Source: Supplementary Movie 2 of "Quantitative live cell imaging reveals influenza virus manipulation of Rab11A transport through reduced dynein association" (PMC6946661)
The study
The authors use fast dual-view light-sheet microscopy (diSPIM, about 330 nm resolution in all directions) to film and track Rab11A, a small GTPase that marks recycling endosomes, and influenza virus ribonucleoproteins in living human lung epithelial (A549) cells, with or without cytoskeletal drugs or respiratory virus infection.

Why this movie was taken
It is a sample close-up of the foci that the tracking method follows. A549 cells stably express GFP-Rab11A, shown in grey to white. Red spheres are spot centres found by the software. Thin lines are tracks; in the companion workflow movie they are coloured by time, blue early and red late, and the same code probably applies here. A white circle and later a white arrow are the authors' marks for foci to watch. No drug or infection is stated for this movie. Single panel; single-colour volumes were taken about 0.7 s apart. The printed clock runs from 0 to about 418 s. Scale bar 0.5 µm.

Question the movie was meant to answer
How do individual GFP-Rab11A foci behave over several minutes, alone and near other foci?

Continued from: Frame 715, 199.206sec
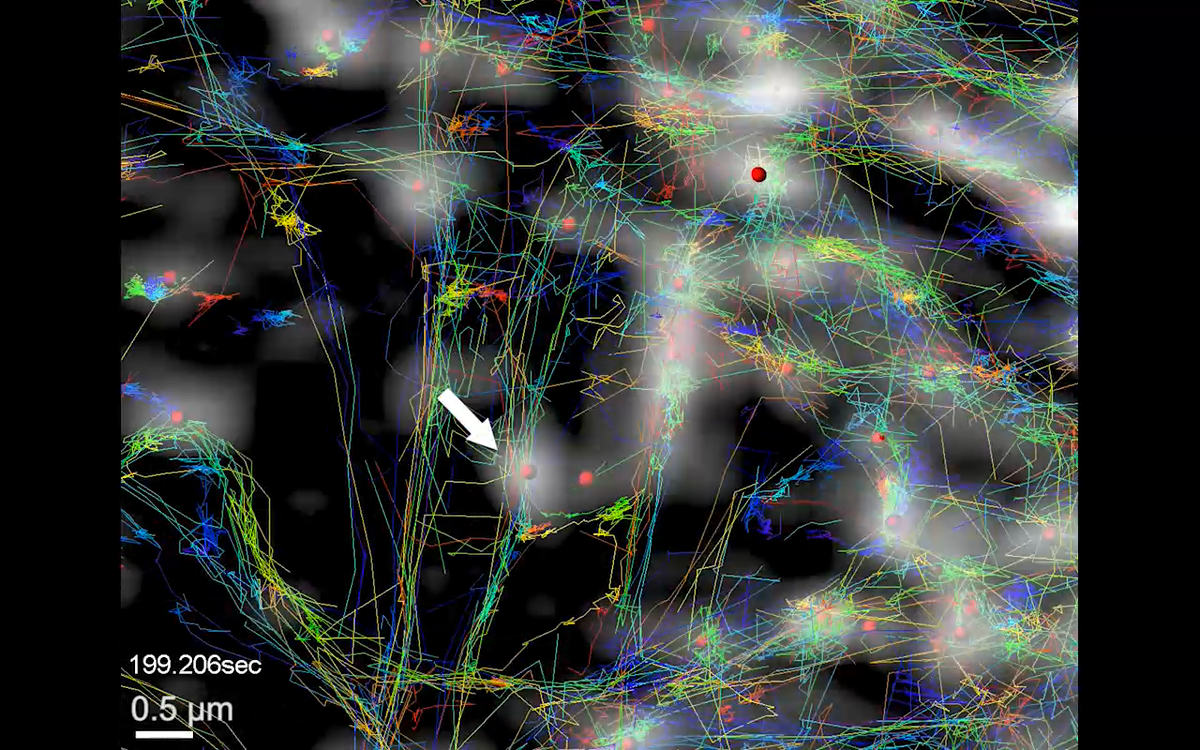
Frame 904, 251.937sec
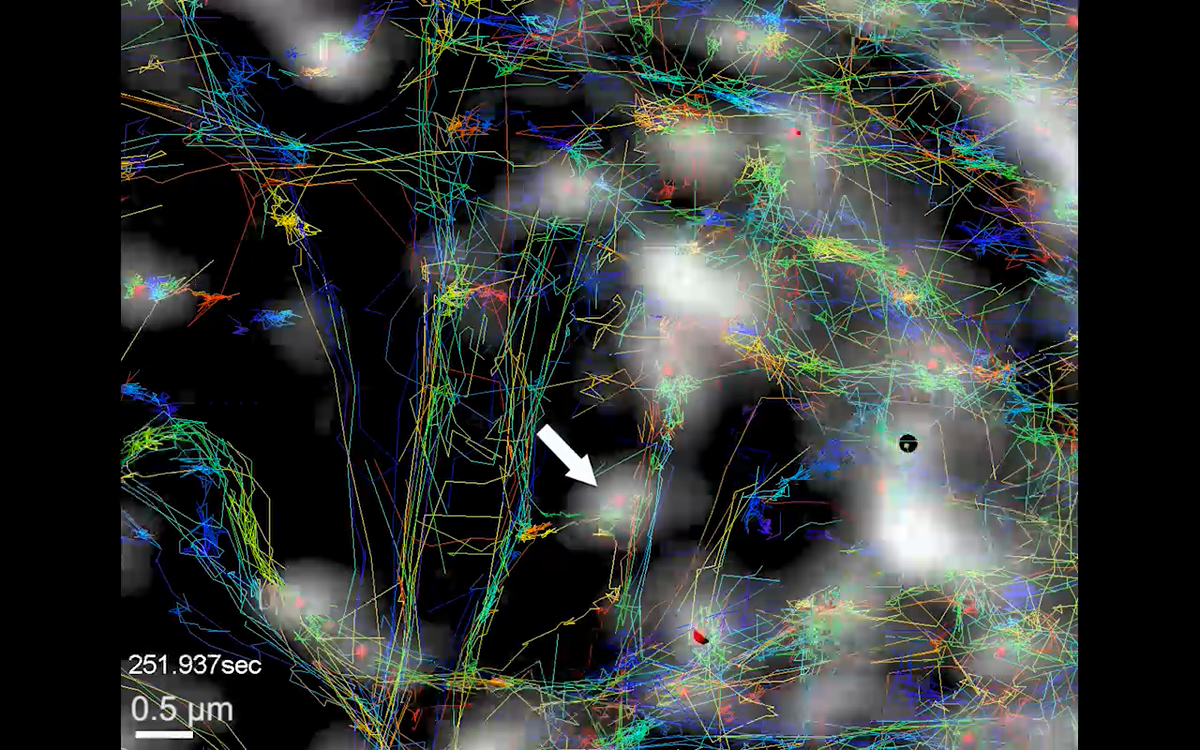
The arrowed Rab11A focus leaves its bundle and creeps across the gap to the next one. It first slips back about 0.5 µm toward the convergence point by 203 s. From 202 to about 212 s dimmer signal links it to a band over 2 µm long on the neighbouring bundle; by 214 s the band has gone and a single bright focus remains, so the link was a tubule, a contact or blur overlap that did not last. The focus crosses about 0.7 µm between 204 and 231 s, roughly 0.03 µm/s, mostly after the link has gone, and stays beside the neighbouring bundle until 252 s. That is more than tenfold slower than its own run along the bundle, so actin with myosin V or a drifting tether is more likely than processive microtubule transport.

Just up that bundle, intense Rab11A gathers by 224 s, fades by 244 s and returns by 249 s, probably carriers repeatedly filling a holding site, or movement in depth.

Near the lower edge, a band about 3 µm long at 208 s gives way to compact foci by 217 s, which suits tubule fission or vesicles bunching as they pause.

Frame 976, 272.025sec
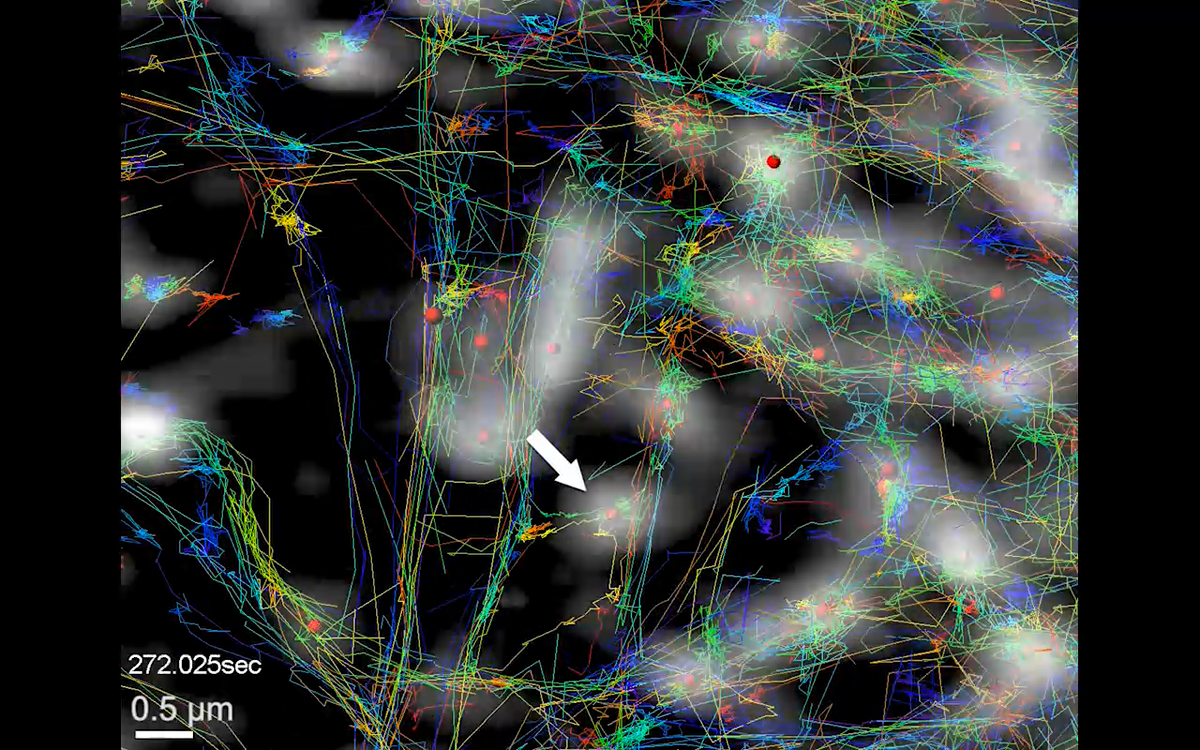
The arrowed Rab11A focus remains held beside the neighbouring bundle for another 20 s while a carrier passes it. Membrane leaves the upstream holding site at 260 s, overlaps the arrowed focus at 262 s, lies beyond it on the same bundle by 263 s and reaches the lower junction by 264–265 s, nearly 3 µm in about 4 s (0.7 µm/s if one carrier). The arrowed focus brightens only during the overlap. Passage, or docking too brief to resolve, fits better than lasting fusion, and its tether resists the traffic.

On the bundle it had left, an elongated carrier at 254–255 s is succeeded by a focus about 2.5 µm nearer the convergence point by 257 s, near 1 µm/s if one carrier. That focus shifts sideways to a small track tangle by about 260 s and pauses until 266 s. By 268 s Rab11A lies 1.2 µm back up the neighbouring bundle (0.7 µm/s), as expected of a reversal by opposing motors, and meets another focus that has come down from above. From 269 s a separate carrier arrives from farther upstream, forming the band nearly 2 µm long at 272 s.

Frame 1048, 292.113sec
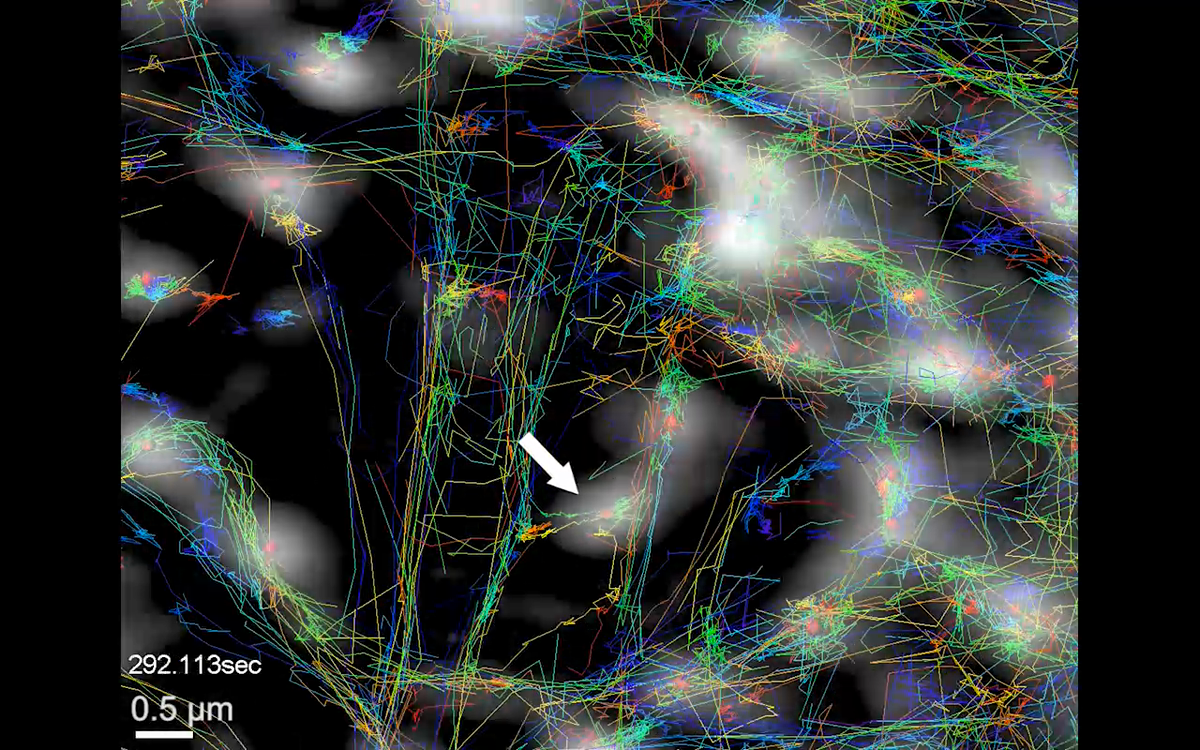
The arrowed Rab11A focus stays tethered through another 20 s of nearby traffic. It keeps its place beside the bundle, and a curved, dimmer link joins it to the upstream holding site from about 279 s onward, strongest near 284 s and weaker near 290 s. The holding site dims as the link strengthens, so its membrane may be spreading into a tubule toward the arrowed focus; blur overlap is possible and transfer is unproven, since the arrowed focus does not brighten.

On the bundle it left, the roughly 2 µm band shortens into an intense focus about 1.5 µm nearer the convergence point by 275 s, stretches into a streak by 276–279 s and gathers at the junction by 282 s. If this is one carrier, it covers about 3.5 µm in 10 s (0.35 µm/s), changing shape while under motor-driven transport. A companion signal lingers upstream until about 282 s. Both have largely cleared by 292 s, so the bundle carries traffic in bursts.

Near the dense track network above, a curved band at 282 s becomes two intense foci by 289 s, then one bright-headed band about 1.5 µm long, probably carriers gathering, with fusion unresolved.

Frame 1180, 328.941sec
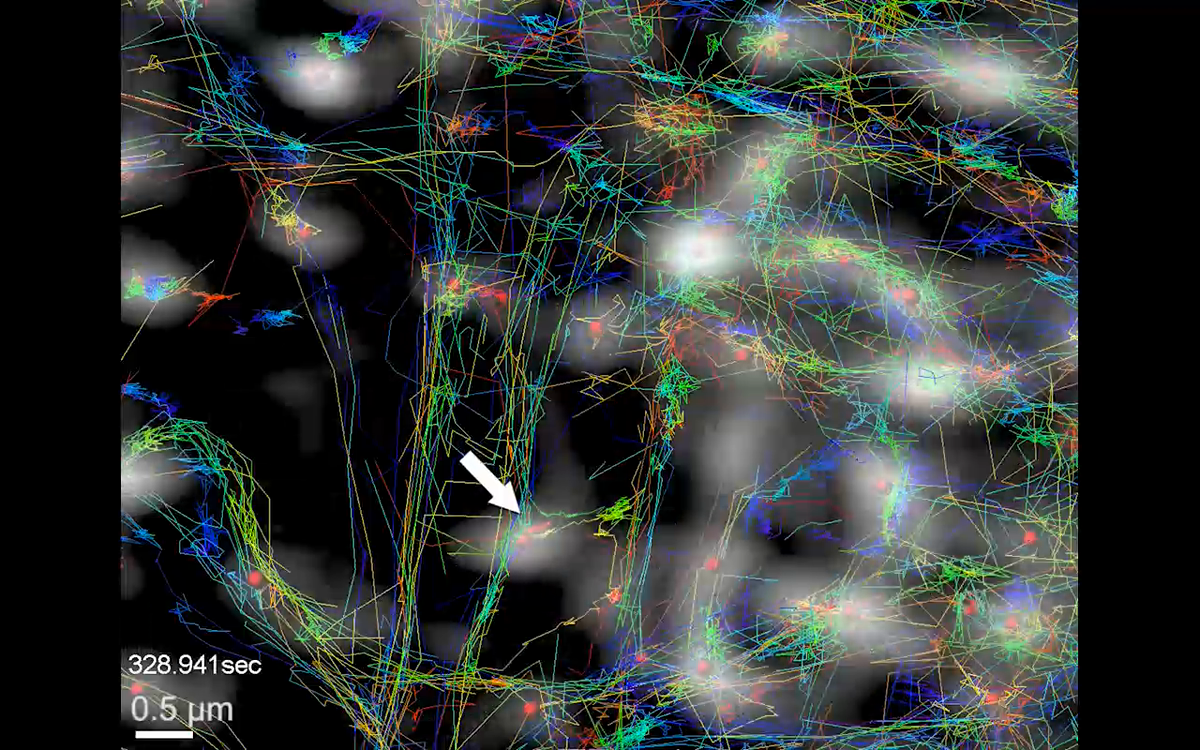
The arrowed Rab11A focus ends its long tethered phase and creeps back across the gap to the bundle it came from. The upstream holding site empties by 297 s, while the curved link stays until 306 s and then vanishes within about a second as the arrowed focus becomes about 30% brighter and stays so past 310 s. Only part of the lost signal reappears there, so partial absorption of a tubule is plausible, but a carrier passing close by at 305–306 s could contribute. The focus then spans the gap by 323 s as a band over 1 µm long with two spots and lies on its original bundle by 329 s, about 0.8 µm at 0.03 µm/s, which again suits actin, probably with myosin V, or a handover through a stretched tether.

Fast carriers use the same place without taking it along. One runs down the original bundle at 299–303 s, sidesteps about 0.6 µm beside the arrowed focus onto the neighbouring vertical bundle by 305 s, and continues to the convergence point by 309 s. Another passes it at 318–320 s, averaging about 0.9 µm/s. This spot behaves like a junction where cargo can change tracks.

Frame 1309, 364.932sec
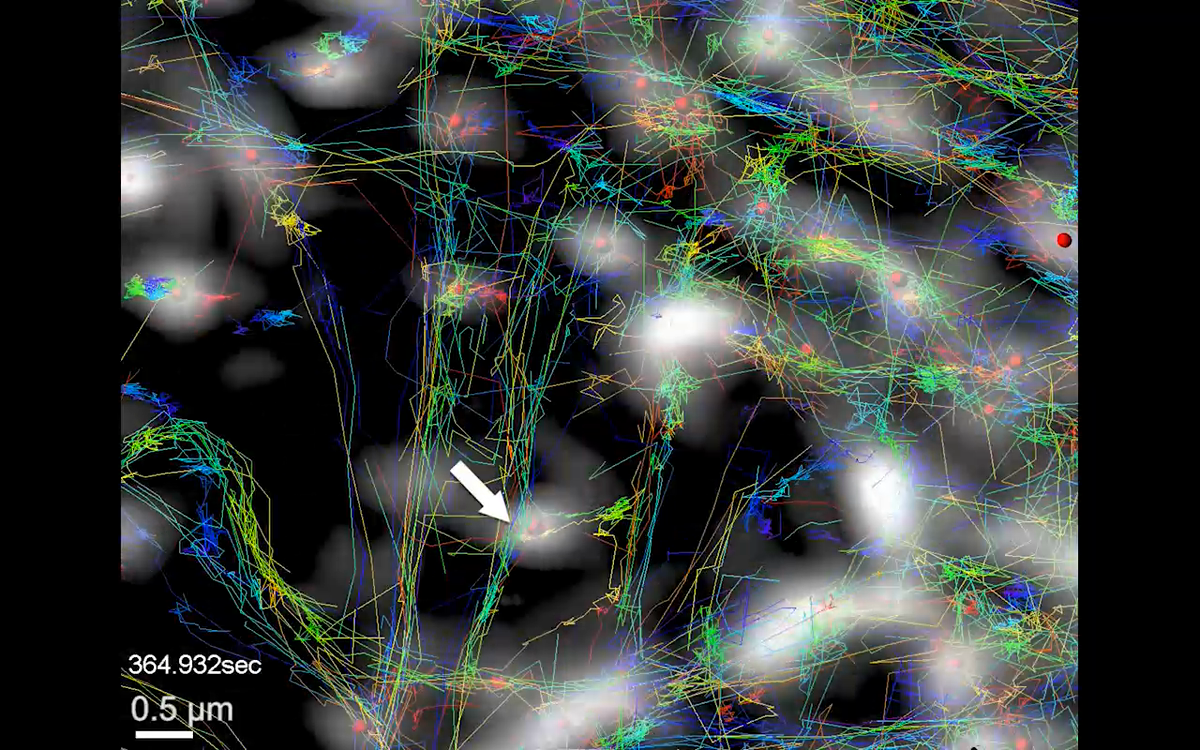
The arrowed Rab11A focus is tethered again, now on its original bundle, where it keeps its place for 36 s while another carrier pauses, touches it and leaves. An intense focus comes down that bundle at 339–342 s and then holds for about 11 s, some 1.3 µm above the arrowed focus. At 353 s it stretches sideways toward the neighbouring bundle, probably pulled along two routes, and from 354 to 356 s it becomes a curved arch, one arm of which reaches the arrowed focus as the holding position clears. By 359 s the arrowed focus is much brighter, with signal trailing down-bundle; by 361 s the trail has moved on and the focus is back near its former brightness. This suits a carrier passing through, perhaps docking or exchanging membrane briefly; overlap in depth would look similar, and lasting fusion is unsupported.

Near the lower edge, Rab11A gathers between 347 and 353 s into an intense band nearly 3 µm long. By 365 s it is two elongated segments with fainter signal between, favouring a convoy or a tubule dividing over one stable endosome.

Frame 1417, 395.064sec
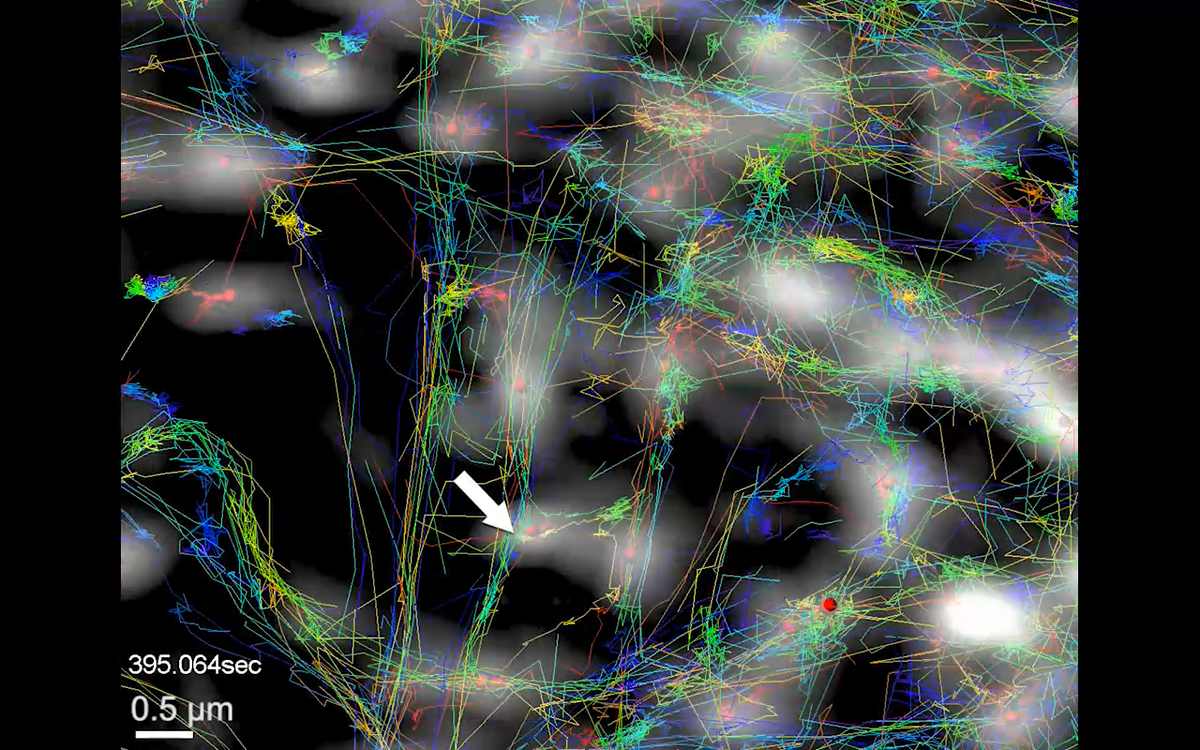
The arrowed Rab11A focus stays tethered for another 30 s while carriers move past or dock beside it, so its immobility is local rather than a general lull in transport. The fastest traffic is on the far vertical bundle. Rab11A is stretched along it at 380 s, compact and intense about 2 µm lower at 385 s, then dashes about 1.6 µm between 386 and 387.5 s, near 1 µm/s if one carrier, and has spread at the convergence point by 390 s. That is compatible with microtubule motors, although two marked spots suggest a convoy.

At the head of the bundle on the other side, a lingering endosome or cluster breaks up. It elongates and gains a lower lobe at 385 s. By 390 s that site has dimmed, and an intense focus lies about 1.2 µm below the lobe, joined to the arrowed focus by a dim bridge. It fades by 395 s, leaving the bridge but no brighter arrowed focus, so docking, tubule contact or blur overlap is possible and transfer is unproven. Meanwhile, a new band about 1.7 µm long appears up the arrowed focus's own bundle.

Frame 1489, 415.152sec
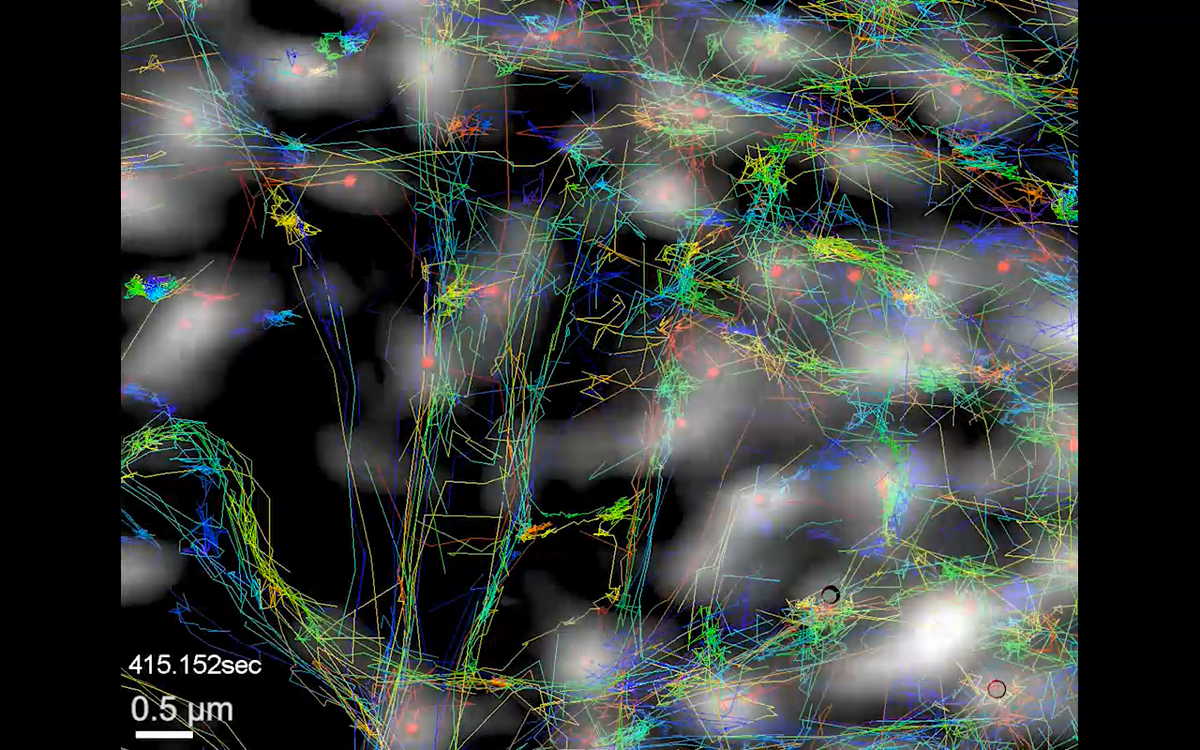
The arrowed Rab11A focus finally leaves its tether, and its fate is unresolved. Its neighbour goes first, dropping about 0.4 µm toward the convergence point between 398 and 399 s and settling as a compact focus by 401 s. The arrowed site empties between 401 and 403 s, while a dim focus appears about 0.6–0.7 µm down its bundle at 402–403 s, where the authors move their arrow, then is lost. Release onto the bundle followed by fast transport, dispersal or movement in depth could each explain this. A different, dim carrier comes down the bundle, reaches the vacated site at 405 s, and signal lies on the next bundle by 406–407 s, as if it sidestepped there.

Near the upper left, Rab11A extends toward the vertical bundles as a band over 2 µm long, its tip advancing at about 0.5 µm/s from 402 s. By 405 s a gap separates the leading 1.5 µm, which continues forward before fading by 407 s. A motor-pulled tubule dividing, or a convoy parting, fits better than retraction.

The brightest long-stationary endosome or cluster also deforms, curving by 412 s and slanting by 415 s, so even stable holding sites remodel within seconds.

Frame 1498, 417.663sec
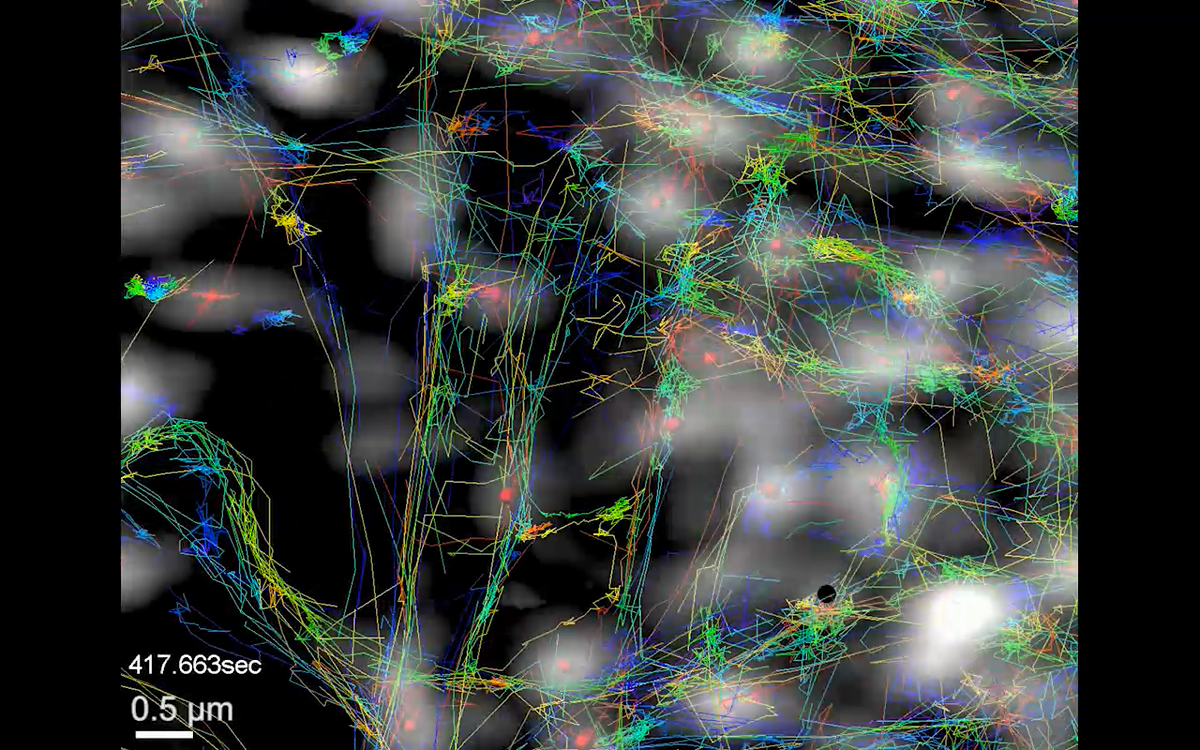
Rab11A membranes here divide, run and gather within two or three seconds. At the left edge, the slanting endosome stretches by 416 s and by 416.8 s has become a compact, intense focus and a dimmer flat band about 1.1 µm apart. Motors pulling a tubule until it split would explain this, as would two touching vesicles parting.

On the adjacent vertical bundle, Rab11A smears along the tracks and a focus lies about 1.9 µm closer to the convergence point by 416.8 s, near 1.1 µm/s if one carrier, within microtubule motor range; by the last volume it has left that spot. A second focus advances about 1 µm on the next bundle between 416 and 417.7 s, so traffic still runs side by side as the recording ends.

The brightest slanting endosome or cluster shortens toward its upper end, suggesting recoil of a tubule or vesicles bunching. Most contacts in this movie have been brief and reversible; none establishes lasting fusion.

